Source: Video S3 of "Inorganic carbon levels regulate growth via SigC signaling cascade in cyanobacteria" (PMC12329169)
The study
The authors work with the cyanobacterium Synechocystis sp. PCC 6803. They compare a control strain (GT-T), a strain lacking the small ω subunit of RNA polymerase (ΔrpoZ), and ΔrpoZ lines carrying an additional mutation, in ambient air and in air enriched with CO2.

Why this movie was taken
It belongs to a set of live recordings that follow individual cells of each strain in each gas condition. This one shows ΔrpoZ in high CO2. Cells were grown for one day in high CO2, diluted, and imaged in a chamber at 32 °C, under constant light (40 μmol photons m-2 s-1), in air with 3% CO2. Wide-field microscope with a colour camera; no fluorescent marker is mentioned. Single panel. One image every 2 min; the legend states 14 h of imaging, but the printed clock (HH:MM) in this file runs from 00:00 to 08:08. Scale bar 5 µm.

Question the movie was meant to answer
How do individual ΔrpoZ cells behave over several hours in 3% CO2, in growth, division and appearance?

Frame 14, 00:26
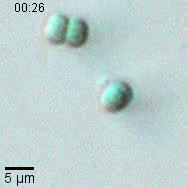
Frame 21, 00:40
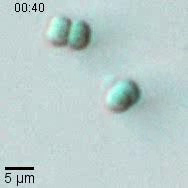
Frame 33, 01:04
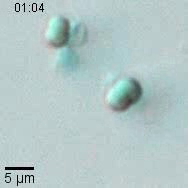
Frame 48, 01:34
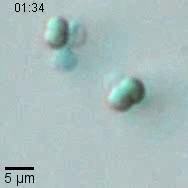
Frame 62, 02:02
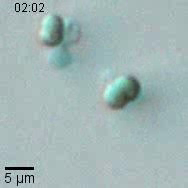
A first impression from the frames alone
Two fully pigmented sister cells burst abruptly, about 90 min apart, in 3% CO2. Seen: each daughter goes from intact and dark to a pale ghost between two consecutive images (00:58-01:00 and 02:30-02:32), with no earlier fading and no obvious swelling. Established: pigment breakdown in cyanobacteria normally takes hours, while envelope rupture under turgor is near-instant. Inference: these cells die by mechanical failure of the envelope, not by chlorosis. Because two sisters fail with a long delay between them, the likelier cause is a shared inherited or septum-linked wall weakness, not one shared break. Loss of ω could misbalance wall synthesis and hydrolysis when high CO2 drives growth. The companion recordings described in the notes (control strain in high CO2, ΔrpoZ in air) show no lysis.

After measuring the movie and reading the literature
Mutant cyanobacteria burst suddenly in high CO2
In one field, two attached sister cells of a cyanobacterium lacking a small RNA-polymerase subunit burst 92 minutes apart, each within one two-minute interval, and threw out a blue-green mass; the source paper already reports this bursting and attributes it to a weak cell wall.

Synechocystis holds its turgor with a peptidoglycan wall. A cell that keeps growing while making too little wall should fail suddenly, not fade. The tests that would prove this here, osmotic rescue, wall chemistry and lysis rates over many cells, cannot be run on these files, so the cause remains inferred.

What is seen is clear. In the upper pair, 2 of 2 sisters burst: one between 00:58 and 01:00, the other between 02:30 and 02:32. These are the two strongest local losses among 244 image steps, without a matching change in the neighbouring pair. That neighbouring pair, same strain and gas, never bursts (0 of 2). Pigment absorption does not drop beforehand. The bursting pair enlarges by about 11% before the first burst and the other pair by about 9%, so no special swelling is shown; a brief bulge, or swelling of the second sister, could be missed.

'Pale ghost' is incomplete. Each cell leaves a pale envelope and throws out a coherent blue-green body, still visible near the end of the movie. Red absorption hardly changes after the first burst but falls by a third after the second, so some signal is lost. Ejection without prior fading favours rupture over chlorosis.

The other movies agree, within small numbers. No burst was seen among about ten starting cells of the control and suppressor strains in high CO2, or two ΔrpoZ cells in air. For the control strain this rests on sampled frames, because the detector's hits fall on the scale bar. In ampicillin-treated control cells, 1 of 3 bursts, between 00:20 and 00:22, while its attached sister stays intact to 10:00.

The source paper already reports this. It says many dividing ΔrpoZ cells burst 'in a spectacular way', cites this video and marks these remnants in Fig. 5b. It reports lower peptidoglycan-precursor transcripts, no lysis in other strains or in air, and likeness to ampicillin, and concludes that an imperfect wall fails under turgor.

What is left is the first reader's shared inherited or septum-linked weakness. Both bodies leave on the same side near the junction, but this is one pair, the breach is unresolved, and two cells of a lysis-prone strain may both lyse by chance. The intact ampicillin sister speaks against it. Nearest other work, in E. coli and S. aureus, already ties such lysis to wall defects and division. Verdict: real, correctly read as mechanical rupture, already in the source paper; the sister-linked cause is untested.

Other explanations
1. Septum- or sister-linked weak spot, as an added factor. For: both bodies emerge on the lower side of the pair, near where the sisters meet (2 of 2). Against: one pair only, breach not resolved, and the attached sister in ampicillin stays intact to 10:00. About 20%. 
2. Second cell damaged by the first burst. For: contact with ghost and ejected mass. Against: 92 min of intact survival. About 10%. 
3. Phage or prophage lysis. For: abrupt; transposases up in ΔrpoZ. Against: ssr1600 suppression and no lysis in air. Not tested. About 4%. 
4. Light or imaging damage. Against: same stated light in every movie, no burst in high-CO2 controls. About 3%. 
5. Artefact (focus, splice, cell floating off). Against: continuous clock, remnants attached, other pair unchanged. Under 1%. 
6. Chlorosis. Against: no prior fading; colour outlasts the burst. About 1%.

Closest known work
PMC12329169 (source, opened): same cells, same bursts, same wall/turgor explanation. Left over: the 92 min sister interval, the exit side and the persistent ejected body, which the passages read do not discuss. 
PMC8372035 (opened, passages): β-lactam-treated E. coli bulge in seconds, swell in minutes and lyse explosively. Same: wall defect plus turgor. Differs: rods, drug-induced, visible bulge (about 3 min, close to our interval). 
PMC6760813 (opened, passages): S. aureus clpX mutants lyse during daughter-cell splitting (16 ± 6% of cells). Same: spontaneous mutant lysis tied to division. Differs: Gram-positive, autolysin-driven, reduced by oxacillin. 
PMC4227741 (search opening only): ΔrpoZ Synechocystis is heat-sensitive; no single-cell lysis in the opening. 
Kurkela et al. 2017, cited by the source for the high-CO2-lethal phenotype, was not found by search and not read.

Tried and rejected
Pre-burst swelling: about 11% against about 9% in the non-lysing pair, not claimed. Survivor growth between bursts: mask merged with the ejected mass. Broad 10% threshold merged cells and halo, not used for size. Detector on control movies: hits viewed were S6 frame 305, overlapping sisters separating; S5 frame 369, brightness jump, frames 2-4 drift and a bright cell leaving; S4 frames 151 and 161, refocus and a passing cell; S9 frames 6 and 272, floating cells. In S1 all top hits lie at y=177 on the scale bar, so the detector is not a valid negative there and absence in S1 rests on 16 frames by eye. Brightness jumps also limit it in S5. Size comparison between strains dropped: masks merge cells and scale bars cannot be checked.

